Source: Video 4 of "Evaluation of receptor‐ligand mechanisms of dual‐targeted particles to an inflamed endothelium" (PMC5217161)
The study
The authors coat 500-nm fluorescent polystyrene spheres with set densities of sialyl Lewis A (sLeA, a selectin ligand), anti-ICAM-1 antibody (aICAM), or both, and test how ligand type, density and ratio affect their interaction with inflamed vessel walls in flowing blood.

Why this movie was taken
It belongs to the live imaging of an exteriorised mesentery vein in an anaesthetised 3-4-week-old female C57BL/6 mouse. TNF-alpha was applied topically to inflame the tissue; particles were injected by tail vein 3 min later and imaged for about 5 min (25x oil objective). Green is particle fluorescence; selected veins were 100-200 µm wide. Particles are probably type F (about 5,000 sLeA plus 5,000 aICAM sites/µm2); if Video 5, type I (7,500 plus 2,500). Methods state recording every 10 ms, but the movie's frame interval is not stated; no scale bar or clock is visible in the two frames seen.

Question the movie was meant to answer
How do particles carrying both ligands behave in the inflamed vein over time, and do they interact with its wall?

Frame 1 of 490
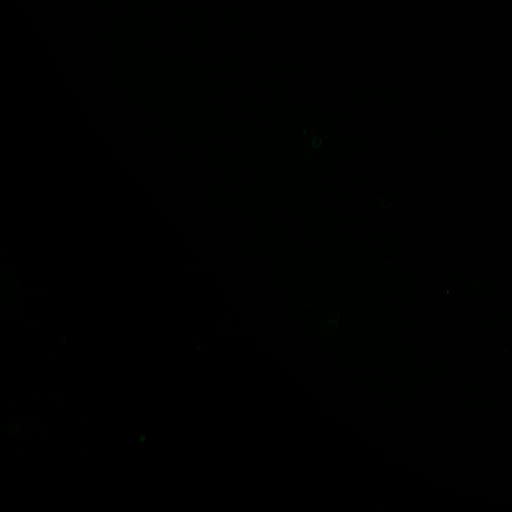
The system is a mesenteric vein whose endothelium is becoming inflamed, carrying blood seeded with 500-nm spheres that borrow a leukocyte's adhesion strategy. In such veins, selectins form fast, short-lived bonds that slow a passing cell, and ICAM-1 then supports firmer arrest. Here sLeA should supply the selectin catch and anti-ICAM-1 the durable hold, so the movie tests whether particles bearing both can leave the flow and stay on the wall. TNF-alpha had acted only about 3 min before injection, too briefly for much new protein synthesis. Early capture would therefore probably depend on P-selectin released from endothelial stores, perhaps helped by surgical handling, and on ICAM-1 already present. Red cells also matter: carriers of 500 nm or less tend to be trapped in the red cell core and so reach the wall inefficiently (PMC8059934).

At this moment hardly any particles have arrived. The vein is the dark strip crossing the field, and its lumen is still empty of signal. The faint, broad band along its far side is adjoining tissue, perhaps with a deeper vessel receiving the first particles. The few dim spots lie mostly in and beyond that band rather than in the vein, so nothing can yet be said about capture. Spots that later hold position along the vein's edges would indicate adhesion.

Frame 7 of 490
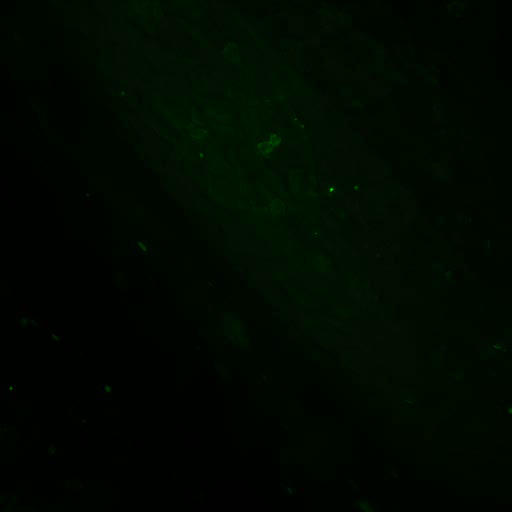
The circulation is now delivering the injected particles, but they reach the tissue beside the vein before the vein itself. Signal in the band along the vein's far side climbs with every frame, most steeply over the last two, while the vein's lumen only just rises above darkness. That order fits a tail-vein bolus that has mixed through heart and lungs and arrives first through feeding vessels, probably deep or out of focus beneath this tissue, with venous return to follow. Tissue fluorescence may also contribute, so the band's brightness is not a measure of particles in the vein.

Nearly all the bright spots change place between frames, including those seen at the start, so most were passing. One tiny spot in the band keeps its position over the last few frames, but it lies outside the vein and could be a fixed camera pixel, so it says nothing about adhesion there. The irregular bright patch, also outside the vein, has just appeared and may be a particle cluster or particles riding on a blood cell. A few short, axis-aligned streaks in the dark strip are the first particles carried by the vein's own flow; its margins show no particle lining.

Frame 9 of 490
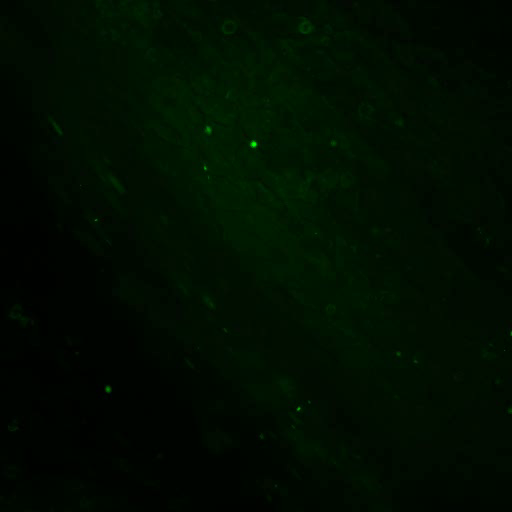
The bolus now enters the vein. Its dark lumen roughly doubles in signal over these two frames and fills with axis-aligned streaks, while the band beside it brightens proportionally less. The lag of a few frames behind that band fits particles reaching the venous side after passing through the feeding vessels and capillaries. The diffuse part of the luminal glow probably comes from particles flowing above and below the focal plane.

Passage still dominates: the irregular patch from frame 7 has gone, which fits a cluster or particle-bearing cell carried off by flow in a neighbouring vessel rather than firm arrest. A larger round spot in the same tissue stays put over the last two frames, a brief pause outside the vein. The new rings could be defocused particles or blood cells with particles on their surface. No continuous lining has formed along either edge of the vein.

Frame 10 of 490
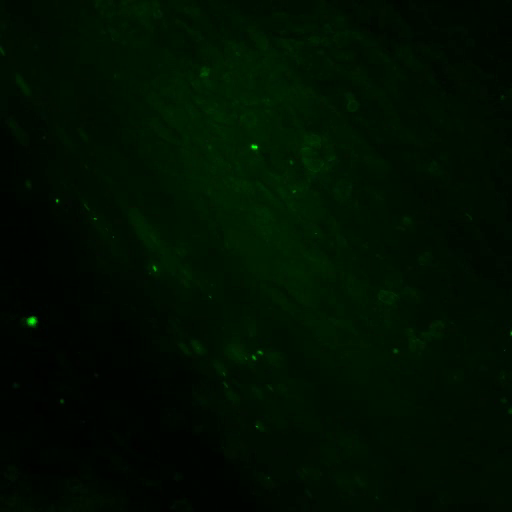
Particles keep arriving in the vein, and most are still passing through. The luminal glow rises again over this single frame, by roughly a third or more in mid-vessel, as the bolus continues to come in, while the band beside the vein is nearing its plateau.

A first candidate for wall contact is a small spot at the vein's near edge, which keeps almost the same place from the previous frame among neighbours that have changed. Brief tethering through selectin bonds would fit, but two frames cannot separate it from a coincidental replacement. Two spots on the far side of the field also hold still, but they lie in tissue well outside the vein.

The larger round spot noted earlier, also outside the vein, is now slightly elongated and displaced, so it was not firmly held. Irregular, cell-sized outlines in the adjoining tissue may be leukocytes carrying particles or defocused clusters; nothing here identifies them. No wall lining has formed.

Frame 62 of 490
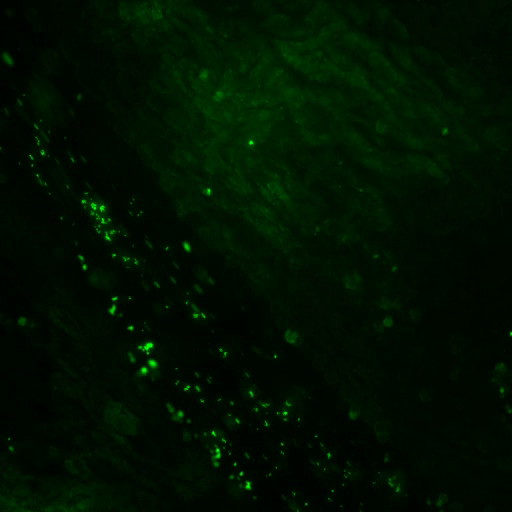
The bolus sweeps through the vein and leaves the first held particles behind. Diffuse signal in the lumen peaks at about frames 14–16 and falls to about a third by frame 30, as expected when the concentrated first pass is diluted and particles are cleared or captured elsewhere. The deeper part of the band beside the vein peaks slightly earlier, at about frames 10–12, and also fades, so it probably included a vessel that filled first; the rest stays bright as textured adjoining tissue.

Most particles in the burst are transient, but from about frame 36 a dense group along the near edge stays put, and several spots farther along hold position through frame 62. The area of stationary particles roughly triples after frame 35. Selectin capture followed by ICAM-1 holding could explain this, though the movie cannot separate the two bonds. Some clusters do not stop at once: around frames 50–58 one creeps along the near edge and joins a stationary group, as a tethered, slowly rolling body would. Elongated spots nearer the middle keep changing, so flow continues past the bound ones.

Many particles sit in compact, cell-sized groups, suggesting that some decorate leukocytes, which also carry ICAM-1 and selectins; clumping or endothelial hot spots are alternatives. Focus settles during this interval, which may sharpen the apparent onset.

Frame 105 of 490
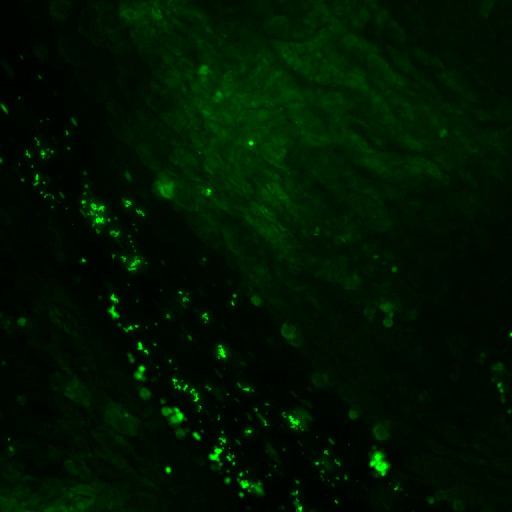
The vein wall is now building up particles at preferred sites rather than coating evenly. The area of stationary particles more than doubles over the interval, while the dense group along one edge and several groups farther along it persist, strengthening the case for firm adhesion. A small mid-vessel group becomes a compact, cell-sized cluster by about frame 83 and holds its place through frame 105. Another forms nearer the far margin by about frame 91 and then stays. Isolated and elongated spots between them keep changing, so the flow still supplies particles and carries many away.

Growth at fixed spots suggests local traps, perhaps adherent leukocytes or patches of endothelium rich in selectin and ICAM-1; bound particles catching one another is an alternative.

Faint round bodies travel along the far margin frame after frame. One slows markedly by about frame 98 and then edges on, while slow movers on the near edge go the same way along the vessel. A shared direction and slow speed fit rolling along the wall with the flow, probably by leukocytes, some carrying particles. A ring-like body meanwhile stays nearly still. The large bright cluster at that margin has only just appeared, so its adhesion is unproven.

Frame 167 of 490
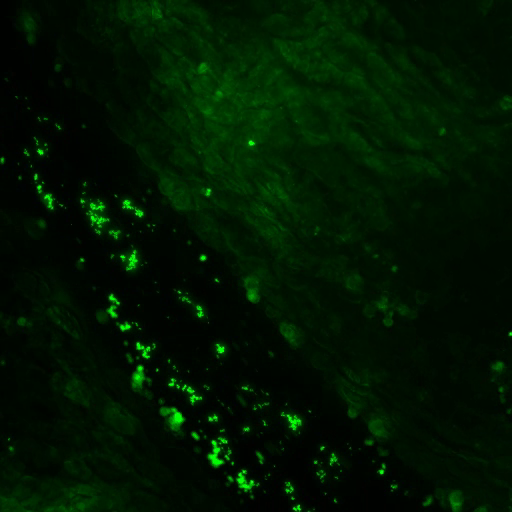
The vein is now retaining particles mainly by filling existing capture sites, while weakly held cells and clusters leave. Groups along the near edge grow denser, a loose trail at their upper end becomes a compact patch, and the cluster nearer the far margin holds its place throughout. The stationary area grows by about two-thirds while passing particles thin out. This supports firm adhesion, probably with ICAM-1 bonds outlasting selectin ones, though growth stays local rather than spreading into a lining.

By contrast, the large bright cluster seen at the far margin in frame 105 is gone in the next frame, and others flash through for single frames, so these were carried by flow. Round bodies along the far margin keep rolling past; by about frame 150 one has joined a stationary body and remains beside it. When focus shifts briefly around frame 120, small round margin bodies tighten into compact bright spots, so some are probably out-of-focus particle groups on the side wall, not leukocytes.

A compact spot nearer the far margin slips along the vessel by about a sixth of its width between frames 127 and 157, in the same direction as the rolling bodies, while its neighbours stay fixed. Drag from flow on a weakly bonded aggregate or a slow-rolling carrier would explain that.

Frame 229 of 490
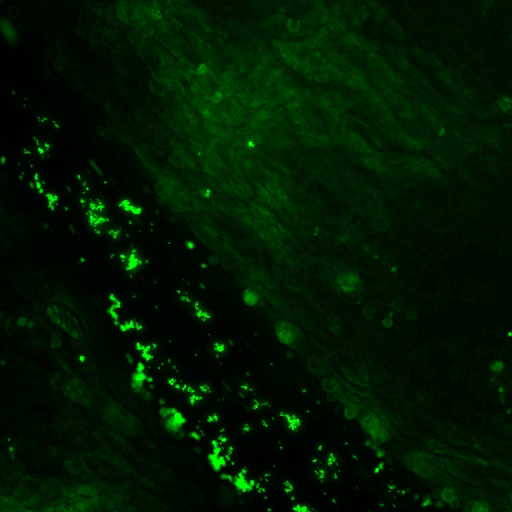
The vein holds nearly all its bound particles in place and keeps adding to existing sites, while bodies on the far margin roll past. Groups along the near edge and the mid-vessel clusters keep their positions, several fill into denser patches, and the stationary area grows by about a third, as multivalent ICAM-1 bonds would predict. Passing particles roughly halve, so the supply is running down.

Along the far margin, a bright textured body travels nearly two vein widths between frames 174 and 192. If the vein is 100–200 µm wide and the movie spans about 5 min, that is roughly 17–34 µm/s, within leukocyte rolling speeds in mouse mesenteric veins: about 60 µm/s unstimulated and 7 µm/s after LPS (PMC3919751). A particle-carrying leukocyte is therefore probable. The body that had joined a stationary one lets go by frame 177 and edges on the same way, so that contact was a pause. Outside the vein, a bright body appears abruptly at frame 180 and stays, probably a particle-laden object lodged in a neighbouring vessel.

Two compact spots nearer the margin slip along the vessel between about frames 208 and 230. Moving together in the rolling direction suggests flow dragging weakly held aggregates or their carriers rather than independent crawling.

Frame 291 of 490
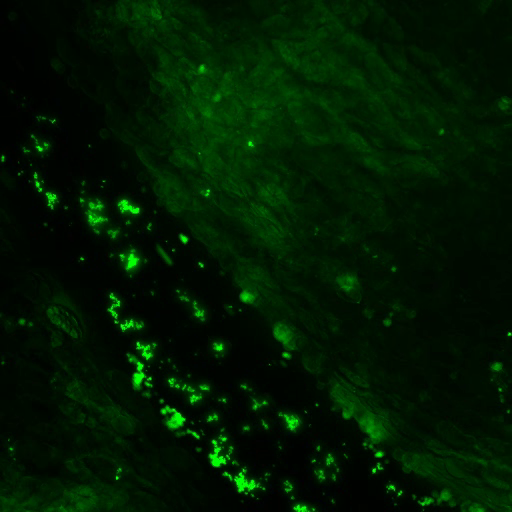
The vein has largely settled into a stable bound state: its particle groups keep their places with little visible growth, while occasional axis-aligned streaks show that flow continues past them. Passing particles continue to dwindle, so a smaller supply probably explains the slowdown, although filled capture sites could contribute.

When focus briefly changes between about frames 243 and 256, the mid-vessel groups blur while many edge particles sharpen. The mid-vessel groups therefore lie at another depth, probably on the vein's floor or roof, which fits wall adhesion rather than suspension in the lumen. In the same plane, the resident round and textured bodies along the far margin tighten into compact clumps with bright particles. They are therefore, at least in part, particle groups on the side wall seen out of focus; a leukocyte beneath the particles is possible but not shown, so an apparently more crowded margin is not good evidence of leukocyte recruitment.

The compact spot near that margin still edges along the vessel while large groups barely move, slower than before. A slipping aggregate or a slow carrier cell would both fit.

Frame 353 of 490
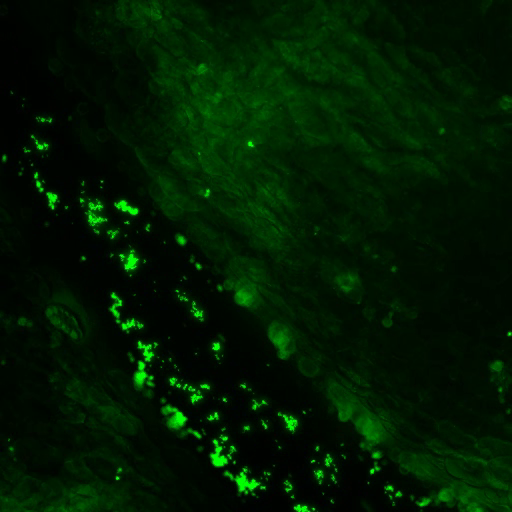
The vein keeps its bound particles under continuing flow: the same groups hold their positions along the near edge and in mid-vessel, with little growth. Faint axis-aligned streaks still pass at several moments, so the supply has dwindled but not stopped. This fits many-bond adhesion that has outlasted the capture phase, probably supported by ICAM-1.

Focus steps between about frames 316 and 333, and the mid-vessel groups end sharper while several near-edge clusters blur. This is the reverse of the change near frame 250, so it again places them at different depths and makes their new texture no evidence of loss or gain.

Along the far margin, capture is still being attempted: from about frame 336 several small spots slip slowly along the wall past a resident clump, in the same direction as earlier rolling bodies, and a faint rounded body lies beside it at frame 353. These look like weakly tethered particles or cells being dragged along, not settled recruits. The older compact spots have almost stopped, as if more bonds now hold them.

The far edge meanwhile shifts into the lumen by a few per cent of the vein's width, without a jump at the focus steps, so slight narrowing is possible.

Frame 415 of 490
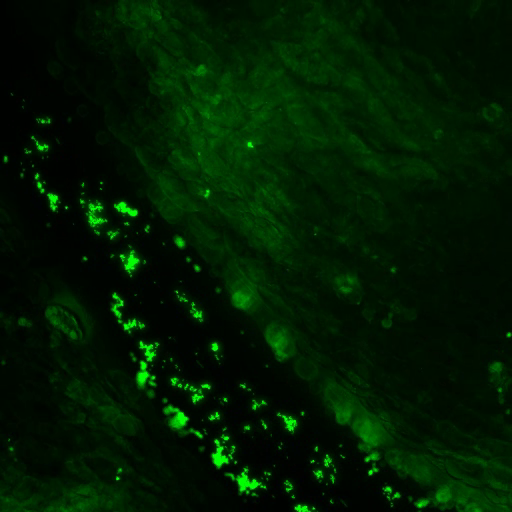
The vein is holding what it caught: the particle groups along the near edge and in mid-vessel keep their pattern, with no clear growth or detachment. Faint axis-aligned streaks still slip past at several moments, so bonds are resisting continuing flow, probably through many ICAM-1 contacts per particle.

Along the far margin, the faint rounded body beside the resident clump is gone by frame 358, and most of the small slipping spots have moved on, merged or left. One small spot stays, so even late arrivals are occasionally held. The resident clumps remain.

Both edges continue to shift slightly toward each other while the surrounding tissue stays nearly fixed. The shift is gradual, whereas focus changes come in steps, so slight narrowing or swelling of the tissue beside the vein fits better than a changed optical plane, though neither is proved. The compact margin spots share this drift, so their present movement is mostly wall movement rather than rolling.

Outside the vein, a ring-like body appears to shift, but its ring widens and its position changes with focus, so this is no evidence of a migrating cell. It may be a particle cluster or particle-bearing cell lying at another depth.

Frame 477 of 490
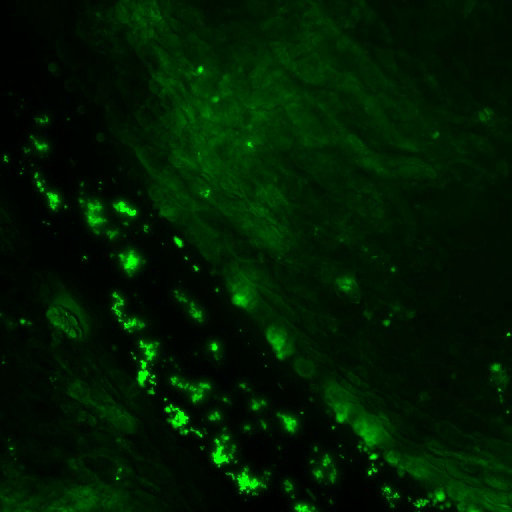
The vein ends this interval still holding its particles. The groups along the near edge and in mid-vessel keep their layout, while occasional axis-aligned streaks, as around frames 420 and 446, show particles still passing. Many-bond adhesion, probably through ICAM-1, remains the simplest explanation, with capture now rare.

By frame 477 focus has shifted: mid-vessel groups blur while both margins resolve into separate particles. This fits a tube with particles on its side walls and on its floor or roof, and is not new capture.

At the far margin, a faint ring-like body is visible around frames 470–477 beside the resident clumps, perhaps a leukocyte or another out-of-focus cluster. If the vein is 100–200 µm wide, the largest residents span roughly 20 µm or more and hardly move relative to the wall, too large for a single neutrophil. Because focusing tightens them into brighter particle groups, defocus probably inflates them, although perivascular macrophages or mast cells carrying or overlying particles remain possible.

Outside the vein, the ring-like body jumps sideways during a brief refocus around frame 446 and returns a few frames later. Its displacement is therefore optical and does not show migration.

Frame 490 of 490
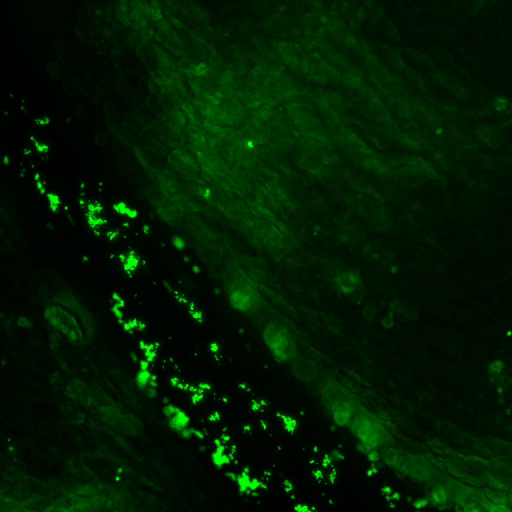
The vein ends the movie still holding its particles, and the mid-vessel groups, sharp again after an abrupt refocus just after frame 477, show the same layout as before, so little was lost. The softened edge groups reflect the change of plane, not detachment. Faint axis-aligned streaks beside the bound groups around frames 488–490 show that flow persists to the end. Overall, these particles mostly arrived early, concentrated at discrete wall sites and then stayed, as expected if selectin bonds aid capture and many ICAM-1 bonds sustain it. Roughly nine in ten of the particle patches present at frame 105 are still occupied now. This movie alone cannot apportion the two ligands or exclude clumping.

Outside the vein, the ring-like body seems to advance by about its own diameter after frame 486, but it contracts to a compact bright spot at the same moment, and a nearby tissue spot sharpens with it. The step follows the focus change, so neither crawling nor rolling needs to be invoked.

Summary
The particles borrow a leukocyte's strategy: sLeA should form quick selectin bonds that slow them, while anti-ICAM-1 should add many firmer bonds. The bolus arrives in order. A band beside the vein, probably tissue with a deeper feeding vessel, brightens first; the vein's own lumen fills a few frames later, peaks at about frames 14–16 and falls to about a third by frame 30.

By frames 36–62, particles had begun to persist along one edge of the vein. The stationary area then grows about fivefold between frames 62 and 229 and only slightly afterwards, while passing particles dwindle, so capture slows as supply falls. The bound pattern persists through frame 490 while occasional streaks show continuing flow. Some clusters and round bodies do not arrest at once but slip or roll along the wall, all in one direction. Focus changes near frames 120, 250, 316–333 and 477 place groups at different depths, as expected for a tube's walls. The frame interval is unknown, so these stages cannot be timed.

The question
Partly answered. The particles do interact with the wall: of the patches present at frame 105, close to nine in ten are still occupied at frames 167, 353 and 488, despite particles still streaming past. Capture is early and patchy, sometimes preceded by slow slipping, then retention is stable with little detachment. In the companion movie that the file order makes the control-IgG one, particles stream through the vein and none stays on its wall, which supports ligand-dependent binding, although it is one shorter recording of another vein. The particle type here is uncertain (F or I), so the movie does not show whether both ligands are needed. It also cannot distinguish direct endothelial binding from binding to adherent leukocytes, or selectin bonds from ICAM-1 bonds.

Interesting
1. Particles gather in compact, cell-sized groups rather than a lining, and some bodies roll along the far margin. One covers nearly two vein widths in frames 174–192, roughly 17–34 µm/s if the vein is 100–200 µm wide and the movie lasts 5 min, within leukocyte rolling speeds in mouse mesenteric veins (PMC3919751). Particle-carrying leukocytes are therefore probable; ligand-rich endothelial patches or clumping could also cause the groups. Labelling neutrophils, platelets, P-selectin and ICAM-1, with uncoated particles as a control, would help.

2. The vein's edges move toward each other, by roughly a tenth of its width between frames 167 and 490, while nearby tissue barely moves. The drift is steady and does not jump at the focus changes, so slight narrowing or swelling of the adjoining tissue is likelier than an optical effect. I am fairly sure of the shift and unsure of its cause. Wall labelling and repeated z-stacks, with vehicle replacing TNF-alpha, would test it.

3. Large textured bodies persist along the far margin and look more prominent late on. When focus changes near frame 250 they tighten into bright particle clumps, so they are at least partly out-of-focus particles on the side wall. Adherent leukocytes, perivascular macrophages or mast cells beneath the particles remain possible. Likewise, a ring-like body outside the vein changes place with focus, so it does not show a migrating cell. Cell-specific markers and z-stacks would separate these.

